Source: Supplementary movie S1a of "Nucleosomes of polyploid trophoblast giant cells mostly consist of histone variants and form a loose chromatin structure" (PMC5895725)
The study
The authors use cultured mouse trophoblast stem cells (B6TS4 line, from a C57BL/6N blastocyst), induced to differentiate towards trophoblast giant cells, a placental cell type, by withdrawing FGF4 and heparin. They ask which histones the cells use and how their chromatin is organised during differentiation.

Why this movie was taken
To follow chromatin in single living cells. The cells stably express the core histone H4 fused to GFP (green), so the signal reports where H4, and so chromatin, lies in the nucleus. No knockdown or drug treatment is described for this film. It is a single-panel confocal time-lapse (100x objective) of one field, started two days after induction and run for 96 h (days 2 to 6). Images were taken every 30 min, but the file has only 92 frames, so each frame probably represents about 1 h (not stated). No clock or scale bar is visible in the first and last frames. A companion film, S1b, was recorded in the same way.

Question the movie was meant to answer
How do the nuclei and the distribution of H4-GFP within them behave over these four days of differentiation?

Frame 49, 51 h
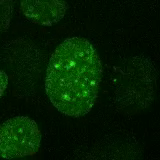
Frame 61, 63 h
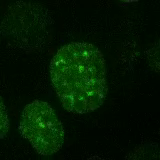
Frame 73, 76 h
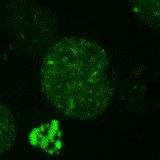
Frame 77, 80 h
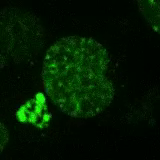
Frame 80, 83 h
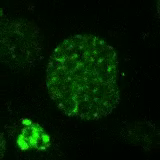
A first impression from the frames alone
Strong chromocentre-like foci give way gradually to many fine foci, and the change starts before the nucleus widens. Frames: at 43-49 h the nucleus shows a limited set of bright, compact H4-GFP foci on a smooth background. By 62-69 h these foci are already less dominant, more irregular and joined by weaker ones, while section area is roughly on a plateau. From 74 h the pattern is fine and scattered, and it lasts to 96 h (about 22 h) through rotation and several shape changes. The notes tie the change mainly to the one-hour widening at about 74 h, but the earlier fading suggests at least two phases. Established: mouse chromocentres are clustered pericentromeric heterochromatin, and H4 is very stable in nucleosomes. Inference: heterochromatin may disperse or lose compaction as the giant-cell state is reached, with flattening adding to or revealing it. Bleaching, dilution and focal depth remain alternatives.

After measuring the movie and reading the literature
One giant-cell nucleus changes to finely speckled chromatin
In one mouse giant-cell nucleus, the only one of three examined to do so, a few bright chromatin spots were replaced by a finer speckle, mostly after the nucleus suddenly looked wider; the paper already shows the start and end, and sharper imaging may explain the apparent rise in spot number.

Two things speak against the strong reading. Only 1 of 3 nuclei examined shows the change, and the rise in foci number does not survive matching late frames to the earlier border sharpness. With one optical section and no z-stack, total number or volume of foci cannot be known.

What is seen is still real at the level of the image. The central nucleus, born at frames 36-37, has about ten compact H4-GFP foci on a smooth background; by the end it shows about 31 smaller-looking ones. Noise and enlargement give only 10-18. Blurring late frames to the earlier sharpness cuts them to 8-10, so sharper imaging could explain the count. It cannot explain the pattern: blurred late frames have one or two strong foci where the earlier frames have eight to ten. The dominant foci did give way, in this section. The matching may over-blur, since border steepness also depends on nuclear shape.

The timing claim is half right. On the size plateau of frames 48-65, skewness falls from 2.27 to 1.49 and dark areas deepen, after allowing for noise. But contrast does not fade steadily. It peaks at 56-61 h, steps down at about 62 h, partly recovers, drops at the widening and partly recovers again. CV and the bright tail have no trend over frames 42-70, and foci number rises meanwhile. The ten strongest foci end as strong as before, as imaged.

The widening at about 74 h is abrupt: area +33%, nucleoplasm -19%, section sum nearly unchanged, with a drop in pattern correlation. Flattening, swelling or a new section would each do this; none was tested.

The S1b nucleus doubles in area but keeps 4-12 foci of increasing contrast, although it may be at an earlier stage. A second S1a nucleus, partly in view, has five compact foci in the last frame. Several large day 6-8 nuclei in the paper's DAPI images keep big clumps, while others look fine.

The source paper already reports foci that 'gradually increased in number' with GFP-poor areas, and Fig. 4a appears to print this nucleus before and after. It infers more heterochromatin, the first reader inferred dispersal; the film decides neither. The nearest other opened paper, PMC8279370, finds gene copies multiplying with giant-cell nuclear size, compatible with more foci but not about chromocentres. What is left is the order of events in one nucleus. Z-stacks with a satellite label and a replication marker in many nuclei are needed.

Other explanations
1. True multiplication of foci with endoreduplication as main cause, about 25%. FOR: density rise at all relative thresholds, not explained by noise or enlargement; paper reads it so. AGAINST: sharpness-matched counts show no rise; S1b and the second S1a nucleus do not show it.
2. Focal-plane change alone, about 15%. FOR: abrupt steps at 59->60 and 70->71, low correlation at 62->63, no z information found. AGAINST: three landmarks seem to persist by eye, pattern lasts about 22 h.
3. Dispersal or decompaction of chromocentres, about 10%. FOR: fewer dominant foci after sharpness matching, skewness 2.3 -> 1.4. AGAINST: top-ten focus strength 0.83 versus 0.86 as imaged; 2 of 3 nuclei keep compact foci; DAPI shows large clumps in several large nuclei at days 6-8 (Fig. 2c, Fig. S2), though some, such as the H2AX day-8 nucleus, look fine-textured.
4. Bleaching, dilution, noise or compression alone, under 5%: measures are ratios and noise-matched controls fail to reproduce the change.

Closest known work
PMC5895725 (source, opened): nearest; same nucleus, more foci, GFP-poor areas. Left as new: only that texture changed before an abrupt widening, in 1 nucleus, and that 2 other nuclei did not follow. PMC8279370 (opened in part): mouse giant cells from stem cells; Prl and Cts FISH signals multiply with nuclear size, some chromosomes disperse, peripheral heterochromatin absent at day 9 by electron microscopy; says giant cells do not form spotty senescence-type heterochromatin foci. Fixed cells, not chromocentres. PMC12134209 (opened in part): forced H3.3 at chromocentres in mouse ESCs lowers H3.1 and alters nuclear shape; no live fragmentation. PMC7163299 and PMC11988277 (abstracts only): chromocentre compaction in fibroblasts.

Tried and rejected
Steady contrast fading before widening: not found. Noise or enlargement making the extra foci: rejected. Noise making the skewness and dark-tail changes: rejected. Sharpness making the extra foci: NOT rejected. Late pattern being the early one seen sharper: unlikely. Repeat in S1b: not found. Registration for section change: breaks found, but cannot separate plane shift from deformation. Autocorrelation width: 2.9-3.8 px, no simple trend, so smaller focus size was not measured. Not runnable: z-extent, total foci, DNA content, chromocentre identity.

